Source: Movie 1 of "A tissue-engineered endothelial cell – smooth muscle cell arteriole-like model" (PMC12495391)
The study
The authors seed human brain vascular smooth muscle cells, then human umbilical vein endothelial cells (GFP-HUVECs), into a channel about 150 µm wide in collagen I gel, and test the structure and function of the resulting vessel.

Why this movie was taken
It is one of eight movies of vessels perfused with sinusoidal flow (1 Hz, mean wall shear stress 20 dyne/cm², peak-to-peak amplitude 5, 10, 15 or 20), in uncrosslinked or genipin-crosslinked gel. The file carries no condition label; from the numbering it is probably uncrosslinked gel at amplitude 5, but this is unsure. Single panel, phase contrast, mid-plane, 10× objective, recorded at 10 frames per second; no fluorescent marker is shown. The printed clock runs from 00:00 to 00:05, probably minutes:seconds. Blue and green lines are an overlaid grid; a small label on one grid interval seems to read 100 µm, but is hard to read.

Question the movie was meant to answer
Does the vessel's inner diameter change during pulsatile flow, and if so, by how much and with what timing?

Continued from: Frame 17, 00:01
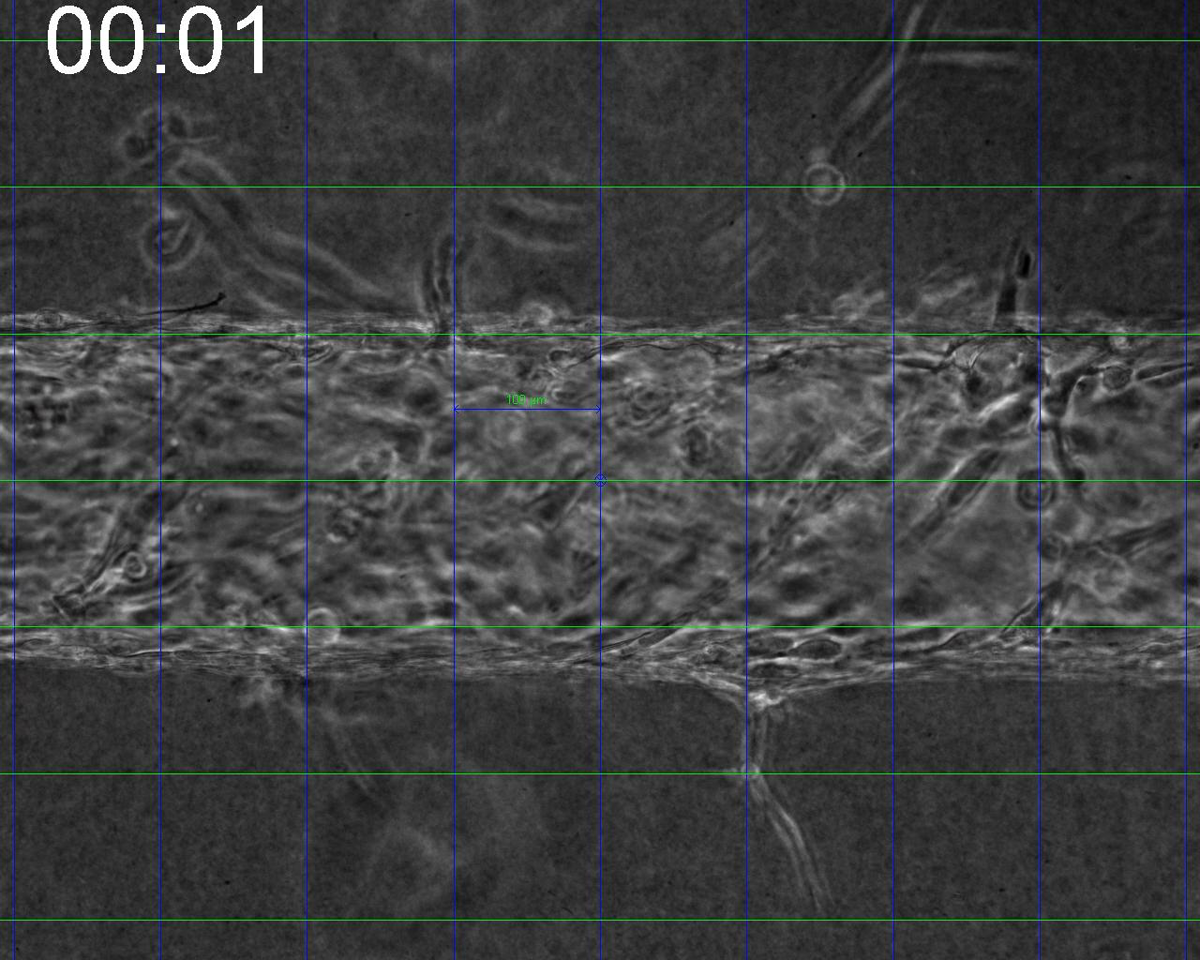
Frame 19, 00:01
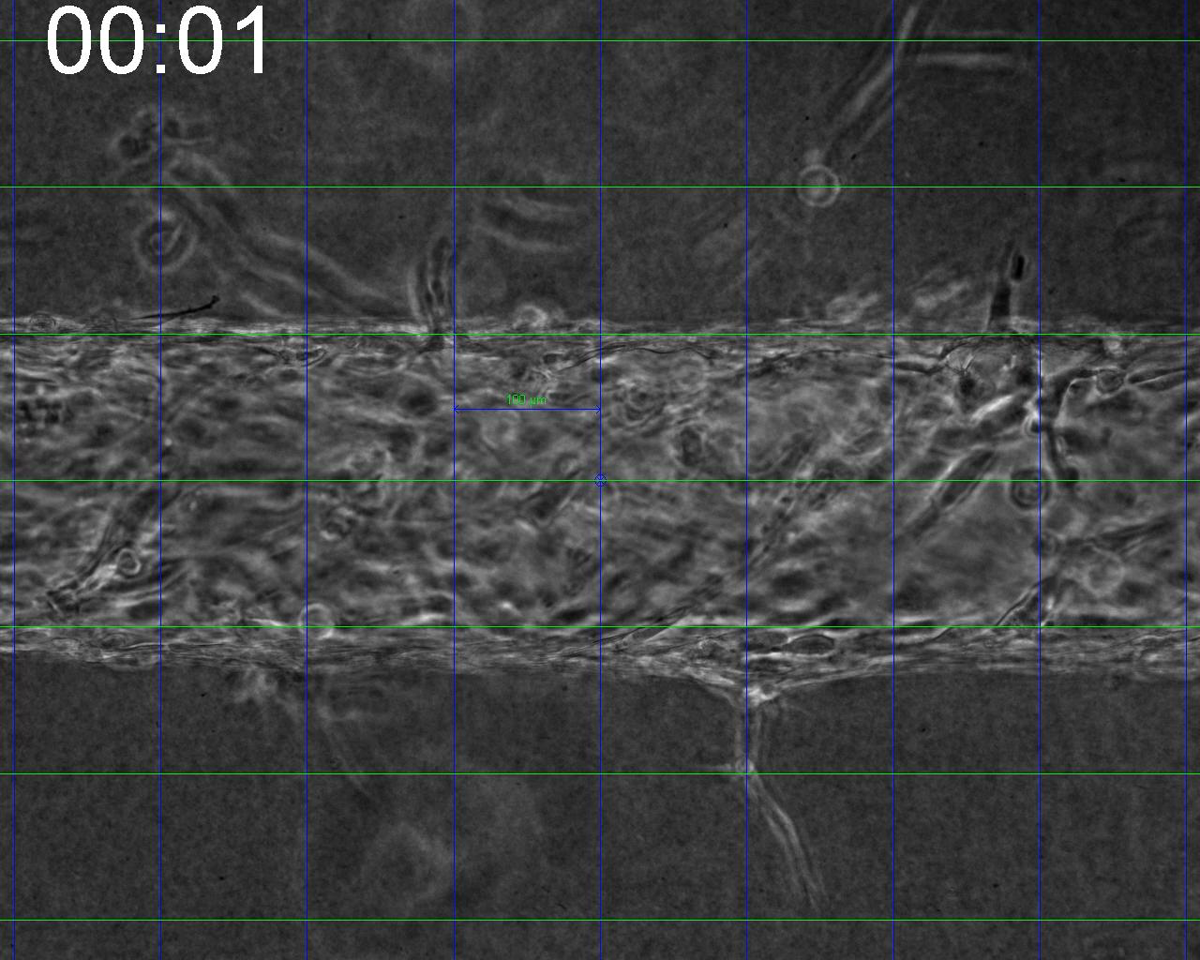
The vessel has passed its second peak and recoils, repeating the reversal of the first pulse about one drive period later. Both walls move inward from the start, faster in the second 0.1 s, by roughly 3 µm above and 4 µm below, so the lumen loses about 7 µm (3%). Stretched collagen and cell layers are probably returning stored elastic energy as pressure falls. A repeat this exact and this fast fits passive recoil better than a new round of muscle contraction.

The matrix again shares the strain: the lower branch retracts with its wall, and the rounded body in the opposite gel moves inward only about 1 µm. Along the axis, wall cells slide back about 4–5 µm and that body 3–4 µm, so motion of the gel as a block still dominates, with perhaps a little extra shear near the vessel. Only about 1 µm of this slide comes in the first 0.1 s, when the walls are already recoiling, so the axial turn comes slightly later than the radial one.

The oval wall cell and the branch base stay attached, with no visible slipping between layers.

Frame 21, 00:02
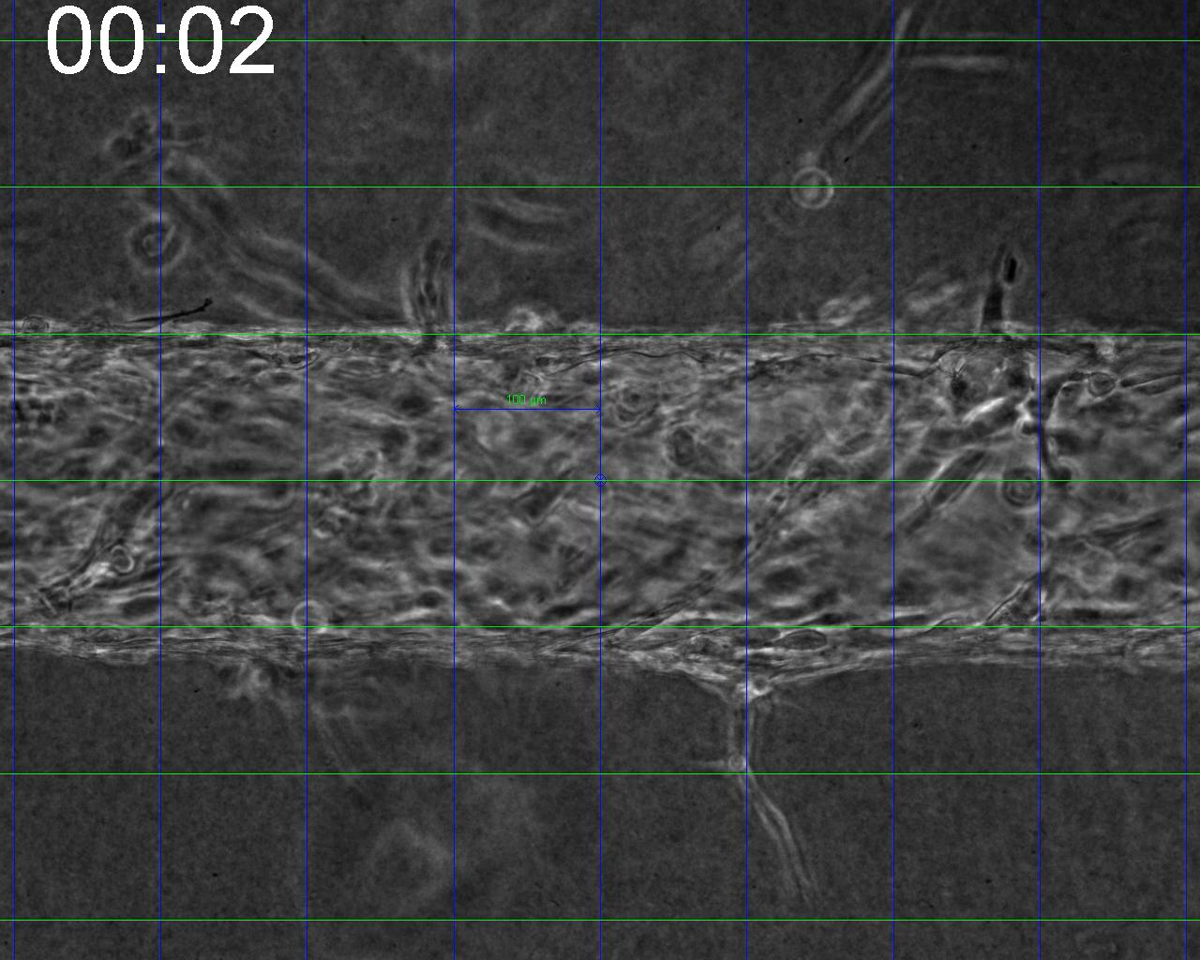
The vessel continues its second recoil, most likely because pressure is still falling and the stretched collagen and cell layers are giving back stored elastic energy. Over about 0.2 s, the upper wall moves inward by roughly 2–3 µm and the lower by 3–5 µm, mainly in the second half. The lumen therefore narrows by about 6–7 µm (3%). Together with the previous step, the wall has recovered about 13–14 of the roughly 15–16 µm gained in this pulse, much as it did in the first. Nearly matching cycles argue against a large loss of tone or lasting stretch so far, though full return is still unseen.

Strain again fades into the matrix: the lower branch retracts with its wall, while the rounded body deep in the opposite gel moves inward only about 1–2 µm. Along the axis, wall cells slide about 5 µm and that body about 4 µm, so bulk motion of the gel still dominates. The oval wall cell and branch attachment look unchanged.

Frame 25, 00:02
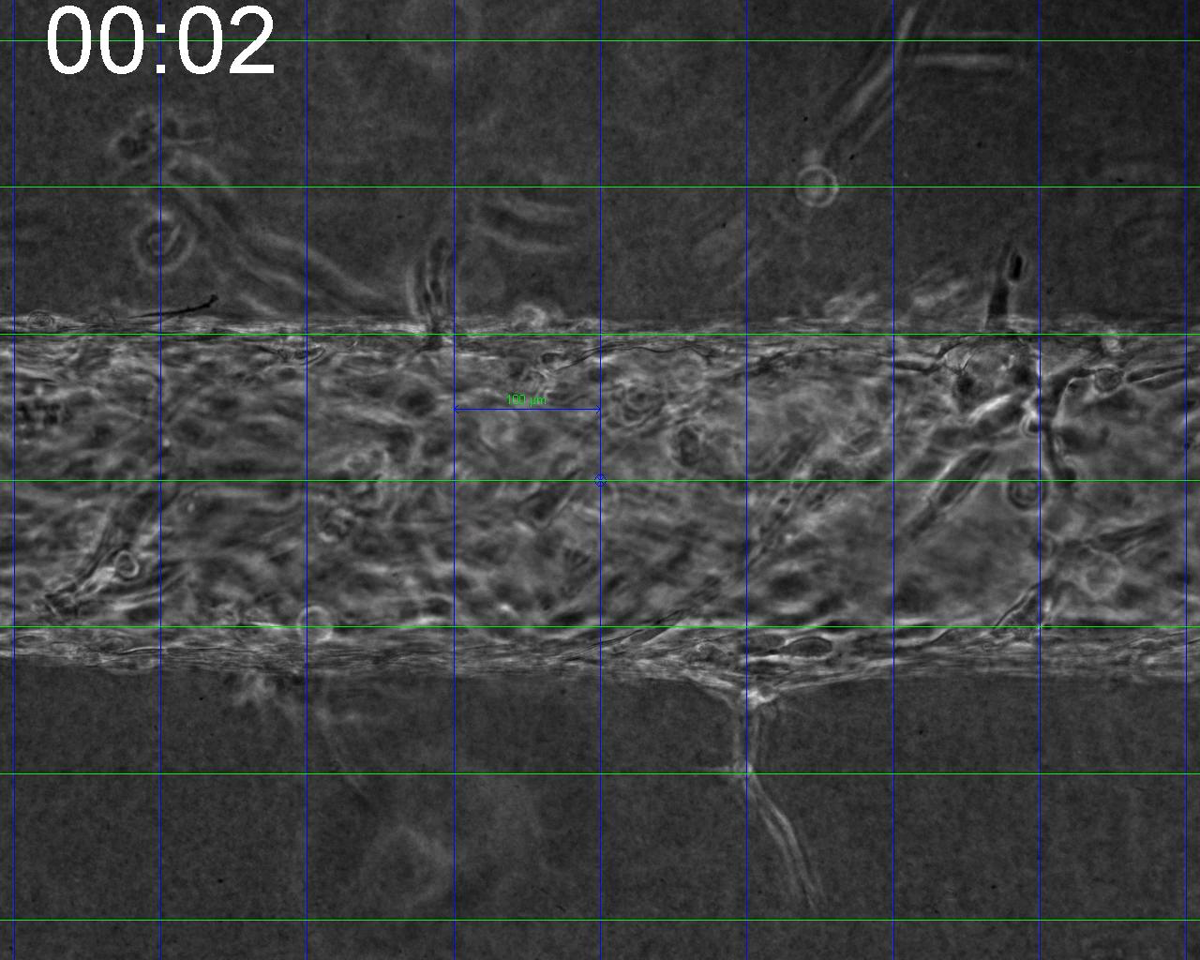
The vessel finishes its second recoil and begins a third stretch, about 1 s after the second one started, so diameter keeps following the 1 Hz drive. The walls narrow by a last 1–2 µm, turn around within the first 0.2 s, then separate quickly over the last 0.2 s. The lumen gains roughly 10 µm net (about 5%), or 11 µm from its narrowest point, reaching the same width as at this phase of the second pulse. Rising pressure probably stretches the wall again, with no clear sign of accumulating stretch or lost tone.

The lower wall again moves farther (about 6 µm, against 3–4 µm above). A cell seen near the vessel's midline also shifts about 1 µm toward the lower side, so the whole vessel probably moves sideways slightly with each pulse, although uneven gel compliance could contribute.

The collagen still dilutes the strain: the rounded body deep in the upper gel moves outward only about 1 µm. The axial slide also reverses again, by about 5–6 µm at the wall and 5 µm at that body from its turning point. The oval wall cell and branch base stay attached.

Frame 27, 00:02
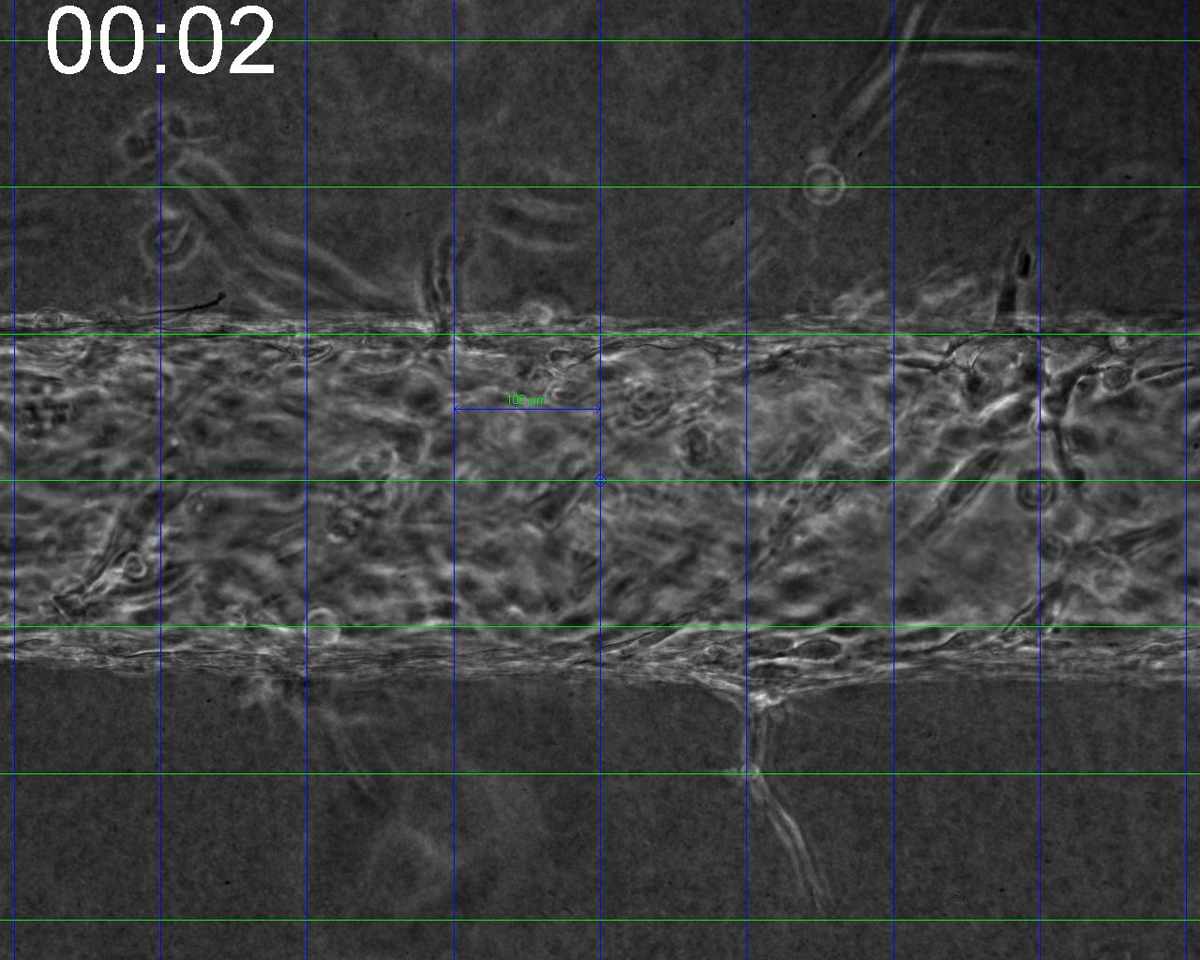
The vessel completes the rising half of its third stretch with the timing of the second pulse. Over about 0.2 s the walls separate by roughly another 4 µm (2%), mostly in the first half, and both slow together as they near the peak. This brings the third widening to about 15–16 µm, equal to the second, so there is still no sign of creep or changing muscle tone.

The two walls share this last part of the rise nearly equally, about 2 µm each; the larger excursion of the lower wall was made earlier in the stretch.

Along the axis, wall cells travel about 6 µm, the branch 5–6 µm along its whole length, and the rounded body deep in the opposite gel about 4.5 µm. The branch tip keeping pace with its base means the gel on that side slides almost as a block, with at most slight shear on the other side. The slide continues by 1–2 µm while the diameter hardly changes, so it again lags the widening. The branch base stays anchored and the oval wall cell keeps its outline.

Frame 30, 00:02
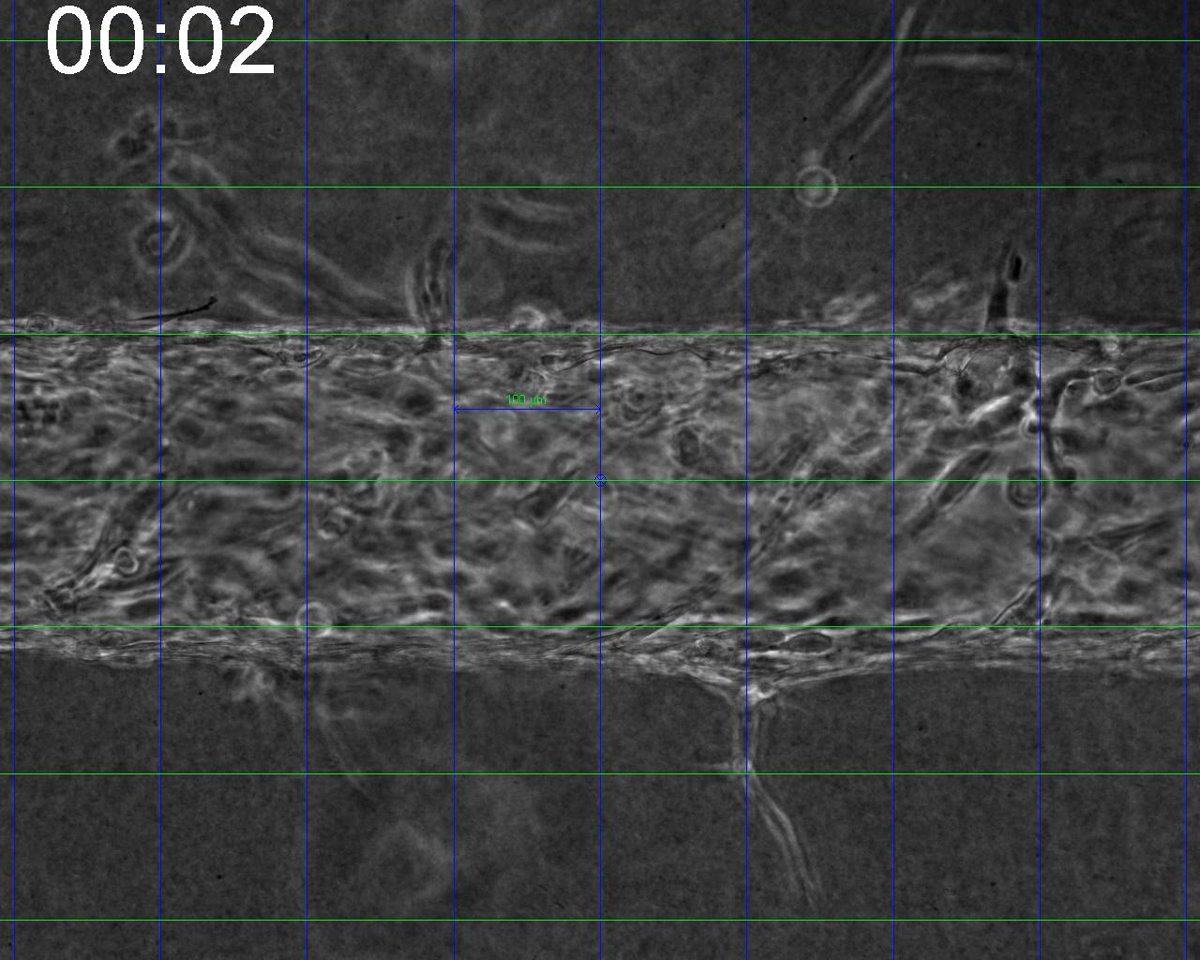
The vessel has passed its third peak and recoils. Over about 0.3 s both walls move inward throughout, with no pause, by roughly 4 µm above and 5–7 µm below, so the lumen narrows by about 10 µm (5%). That is nearly two-thirds of this pulse's gain, as expected for the early and middle part of a smooth 1 Hz fall. Three peaks about one drive period apart make tracking of the pressure wave the best explanation. Stretched collagen and cell layers probably pull the wall back, with no need for muscle contraction.

The surrounding matrix takes up part of the recoil: the lower branch retracts with its wall, whereas the rounded body deep in the opposite gel moves inward only about 2 µm. Tissue also slides back along the axis, about 6 µm at the wall and 5 µm at that body, so motion of the gel as a block still dominates.

The oval wall cell keeps its outline and the branch base stays anchored, so repeated loading has not visibly loosened the cell layers.

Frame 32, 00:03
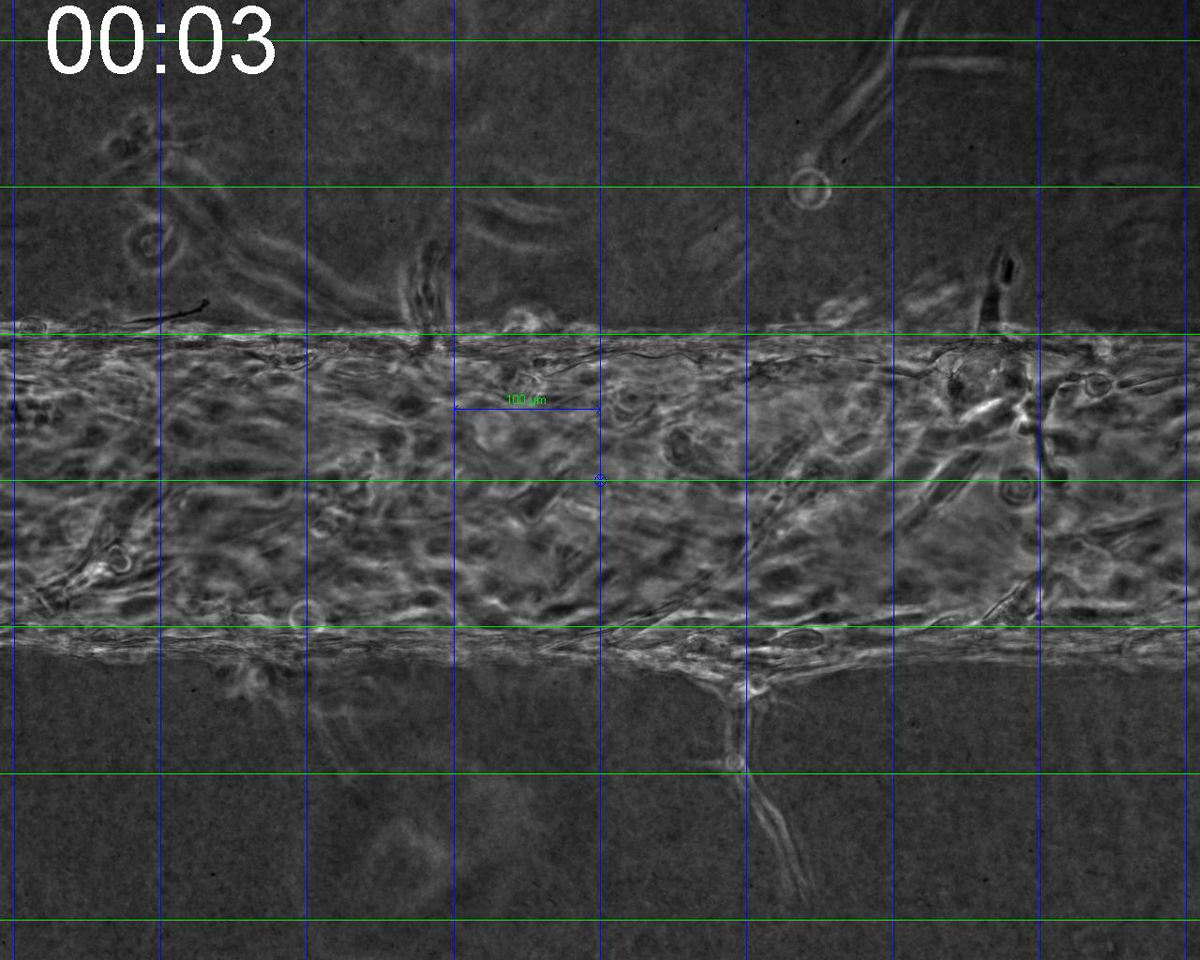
The vessel completes its third recoil, probably because falling pressure lets the stretched collagen and cell layers return stored energy. Over about 0.2 s the upper wall moves inward by roughly 2 µm and the lower by 3–4 µm, both mainly in the first half, so the lumen narrows by about 5–6 µm (3%) and levels off near its minimum. With the previous step, essentially all of the roughly 15 µm gained in this pulse is recovered, as in the second cycle. So the wall still shows no clear creep or loss of tone.

The lower branch again retracts with its wall, while the rounded body deep in the opposite gel moves inward only about 1 µm, as strain fades into the collagen. Along the axis, wall cells slide back about 5 µm and that body about 4 µm. This slide is still going in the last 0.1 s, when the walls have nearly stopped. Axial motion thus runs slightly behind narrowing, suggesting that the gel's lengthwise sliding and the wall's radial recoil are partly separate responses to the pulse. The oval wall cell and branch base remain anchored.

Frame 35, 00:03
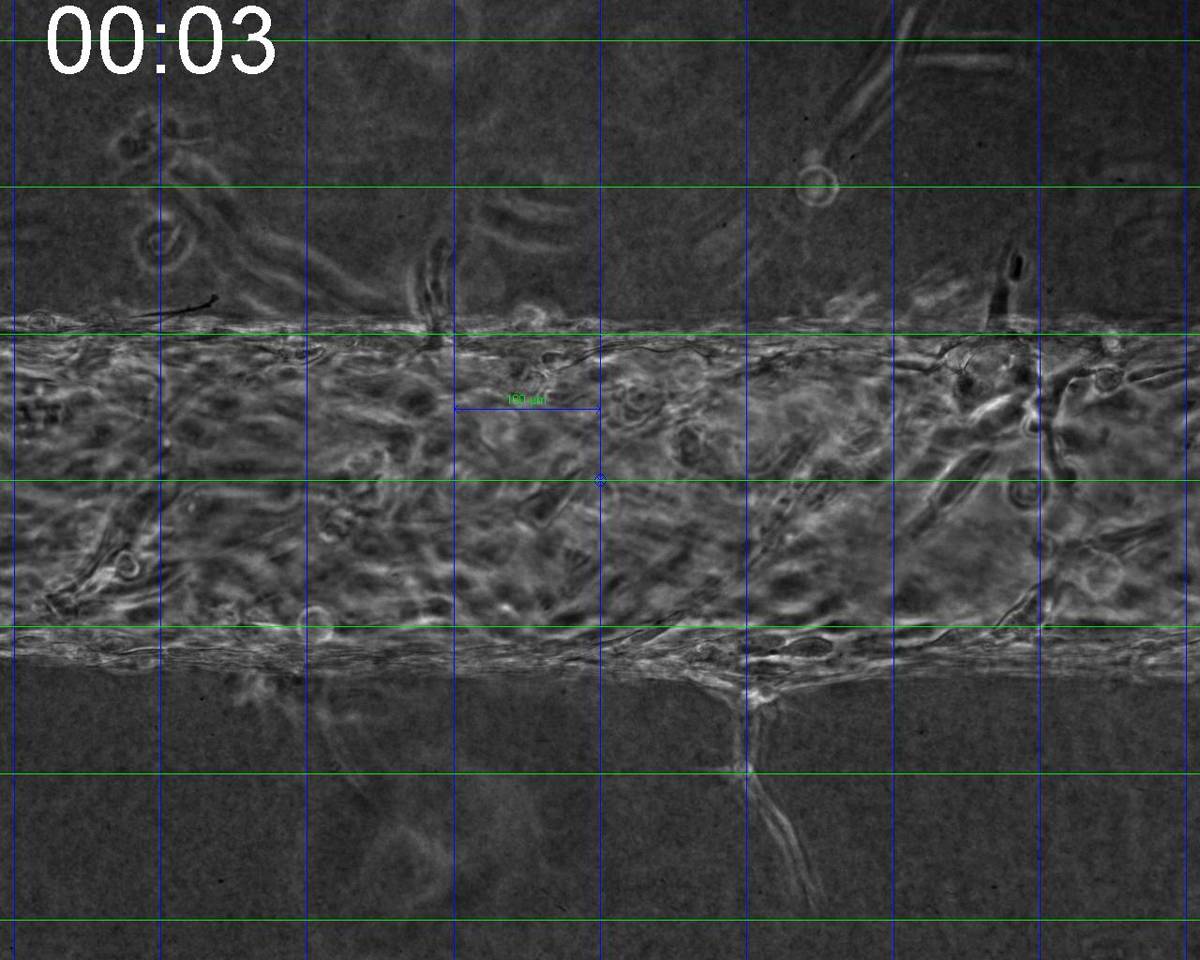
The vessel leaves the bottom of its third recoil and begins a fourth stretch, about 1 s after the third started, so diameter stays locked to the 1 Hz drive. The walls separate slowly for the first 0.1 s, then with increasing speed. The lumen gains about 11 µm (5%), reaching the same width as at this phase of the two previous pulses. This repeat again favours passive, pressure-driven stretch without visible creep or a change in muscle tone.

The lower wall again moves farther (about 7 µm, against about 4 µm above), while the rounded body in the upper gel moves outward about 2 µm. Tissue slides about 5–6 µm along the axis near the wall and 5 µm at that body, mostly in the last 0.1 s. Both walls have already started outward before most of this slide, so axial motion lags radial motion at this turnaround as it did on recoil.

The oval wall cell and branch base stay attached.

